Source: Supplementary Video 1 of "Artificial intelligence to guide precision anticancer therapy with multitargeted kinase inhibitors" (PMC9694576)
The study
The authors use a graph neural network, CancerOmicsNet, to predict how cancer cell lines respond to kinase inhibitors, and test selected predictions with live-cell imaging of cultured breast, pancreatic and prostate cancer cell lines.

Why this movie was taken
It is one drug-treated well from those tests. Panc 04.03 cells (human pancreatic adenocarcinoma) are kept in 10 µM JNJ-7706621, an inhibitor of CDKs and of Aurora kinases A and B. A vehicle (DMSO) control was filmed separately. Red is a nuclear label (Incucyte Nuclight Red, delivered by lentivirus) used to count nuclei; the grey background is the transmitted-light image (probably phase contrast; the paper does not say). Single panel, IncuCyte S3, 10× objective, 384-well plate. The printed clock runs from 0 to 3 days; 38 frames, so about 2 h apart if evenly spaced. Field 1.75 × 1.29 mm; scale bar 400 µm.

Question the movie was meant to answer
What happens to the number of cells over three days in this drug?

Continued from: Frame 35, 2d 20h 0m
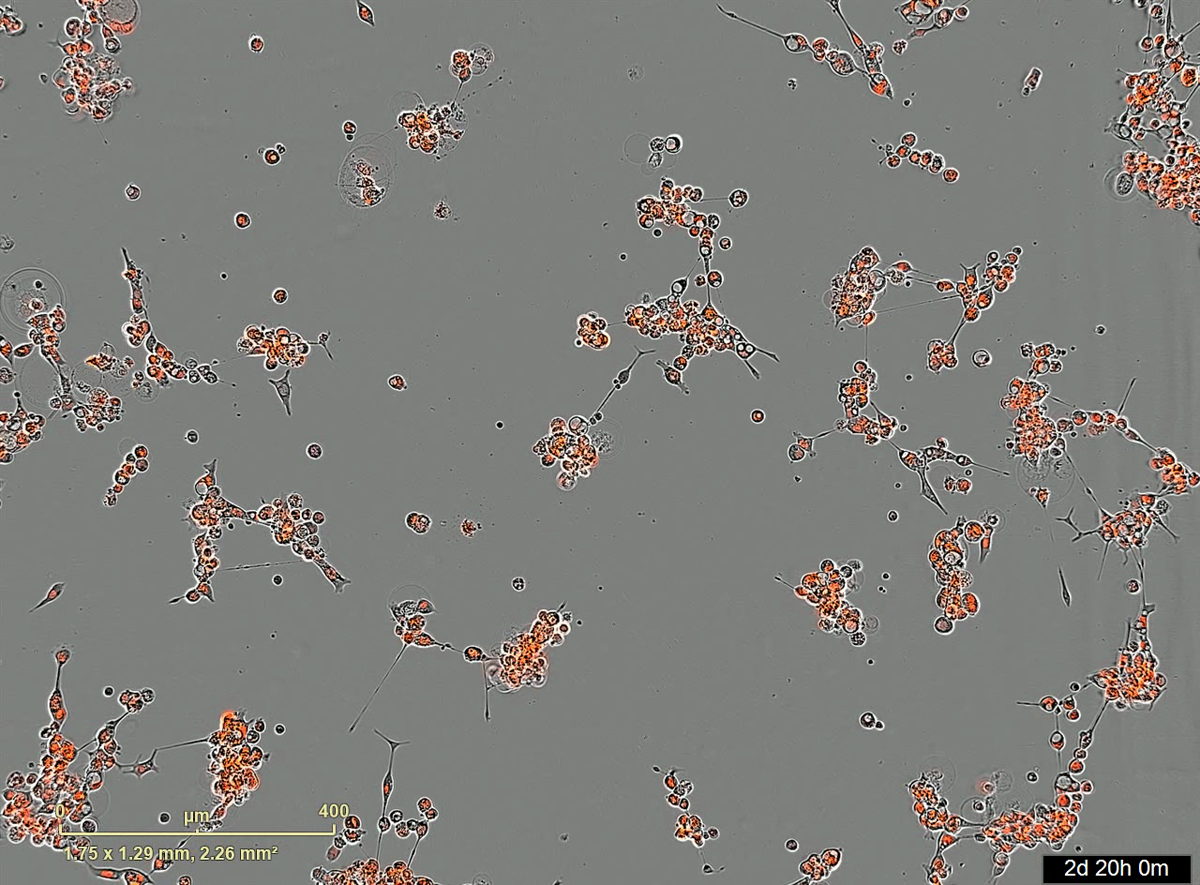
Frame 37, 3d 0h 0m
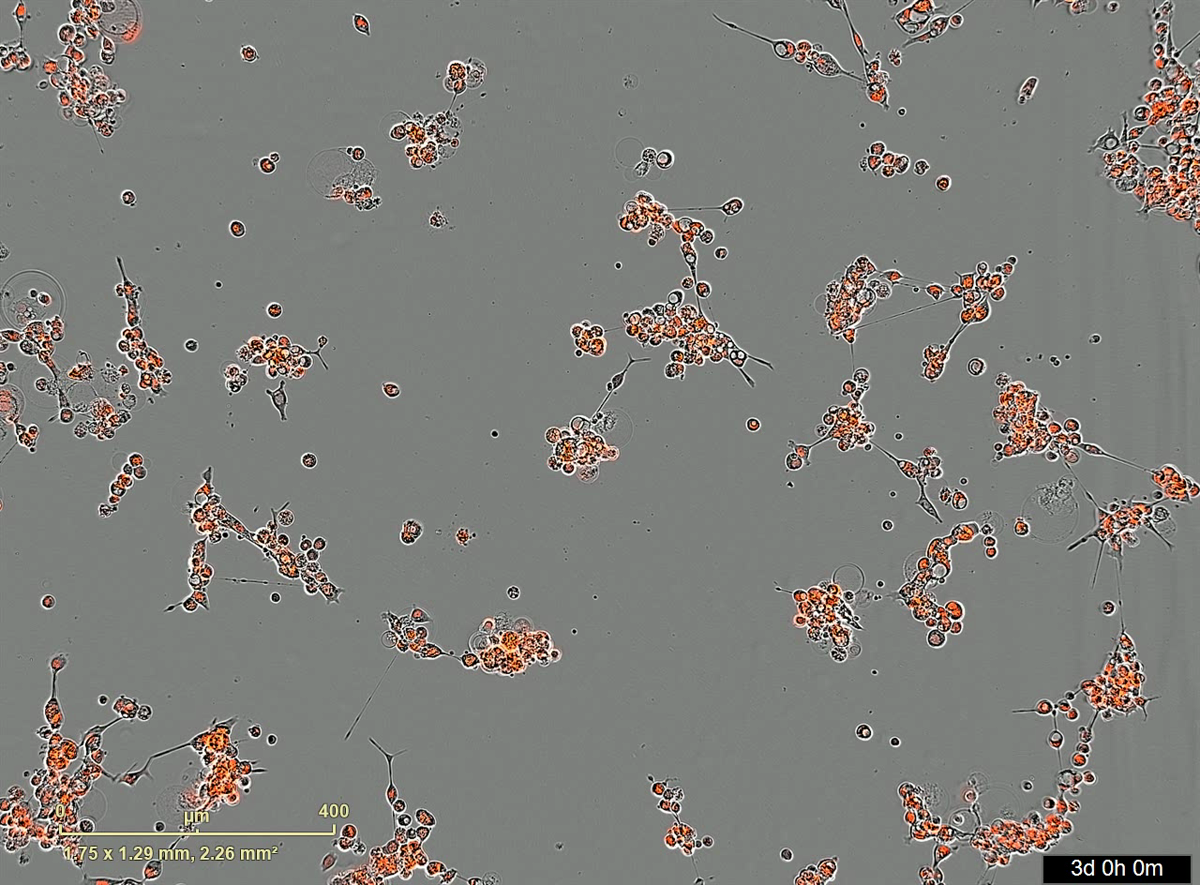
The cells end the third day still contracting and adhering, with no division identified. About 410 nuclei can still be told apart, against roughly 650-710 through the first day, and summed nuclear label is about a quarter below its 26 h level. Crowding inside clumps hides nuclei and rounding may dim them, so the true loss is smaller than the count suggests; with deaths visible, the response looks like blocked growth plus slow attrition rather than mass killing. Sparse division offset by death cannot be excluded.

In the crowded region, the arched arm of the dense column pulls straight by 70 h, leaving a taut process to the neighbouring clump. The nearby isolated spindle cell is gone by then, while one at the left margin rounds without dividing. The lower central island, until now two lobes, is pulled into a single tight ball by 70 h. Cells at the tip of a mid-left chain leave it and join the next island by 72 h.

Ballooning still yields both living and failing cells. The 80 µm sphere comes off the column by 70 h carrying a speckled, unlabelled mass, probably a dead cell. Another sphere, about 45 µm wide, swells from a central-right island by 72 h. Near the top, the large sphere's outline fades as its label gathers at the base, which could be leakage or defocus.

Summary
Panc 04.03 cells normally enlarge their islands by passing through S phase and mitosis, steps that need the CDKs and Aurora kinases targeted by JNJ-7706621. At 0 h they form flat, spread islands, already with some vacuoles and probably some multinucleate cells. By 2 h they are packed with clear cytoplasmic vacuoles, which enlarge and press on nuclei through 10-14 h, largely plateau from about 18-22 h, and become hard to find after about 50 h as cells round and pile up. From 6 h the cells withdraw their lamellae but still adhere, crawl and contract. Islands become open networks of bodies and tethers (14 h, 1d 8h), whose contacts break, recoil and re-form. As weaker anchors fail, the networks condense into compact clumps with long stretches of bare substrate between them (2d 2h to 3d). A few cells balloon into large, thin-walled spheres, scattered cells collapse or fragment, and an island at the left margin breaks up after about 2d 14h. No division was identified. The cells probably remain contractile while their cycle is blocked, but the arrest stage is not shown.

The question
The number of nuclei does not rise, and probably falls modestly. About 650-710 nuclei can be told apart through the first 26 h, then about 575 at 1d 14h, 510 at 2d 2h and 410 at 3d. Much of that fall is clumping, because nuclei overlap; the summed nuclear label, less affected by overlap, drops by about a quarter from 26 h to 3d. In the separate vehicle well the same count climbs from about 410 to 2,900 and the cells nearly fill the field, although sheets spreading in from outside add to that rise. The contrast supports drug-blocked growth with slow attrition, not mass killing; it rests on one well of each. The shrinking covered area mainly shows retraction and cannot be read as cell loss. Rounding may dim label, cells cross the field edges, mitoses could fall between frames, and multinucleate cells separate nuclear from cell number, so the true loss is uncertain.

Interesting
First, vacuoles multiply within 2 h, faster than cell-cycle arrest would explain. The vehicle well and the well given PP1 show only scattered vacuoles that early, and PP1 cells also fail to multiply, so vacuolation and stalled growth are separable. They could be swollen endolysosomes from an off-target effect, or macropinosomes. Other kinase inhibitors swell late endosomes and lysosomes rapidly by hitting PIKfyve unintentionally (PMC10803372); whether this one does is a guess. Test other CDK/Aurora inhibitors and the PIKfyve inhibitor apilimod, using LAMP1, Rab7 and dextran uptake.

Second, some thin-walled spheres persist, pivot and widen to roughly 115 µm (2d 2h), with labelled nuclei displaced inside or to one side. Similar spheres occur in the vehicle and PP1 wells at 0 h, so the drug is not needed to form them. They could be ballooned cells, or small cysts filled by duct-like fluid secretion; I cannot choose between them. Confocal imaging with membrane and ZO-1 markers, plus CFTR or ion-transport inhibitors, would separate these.

Third, tethers hold for hours, then shorten within one interval as islands compact. This probably reflects adhesion failure under steady actomyosin tension, with moderate confidence; weakened adhesion alone could contribute. Test with blebbistatin or a ROCK inhibitor, laser cutting of tethers, and paxillin imaging every minute.

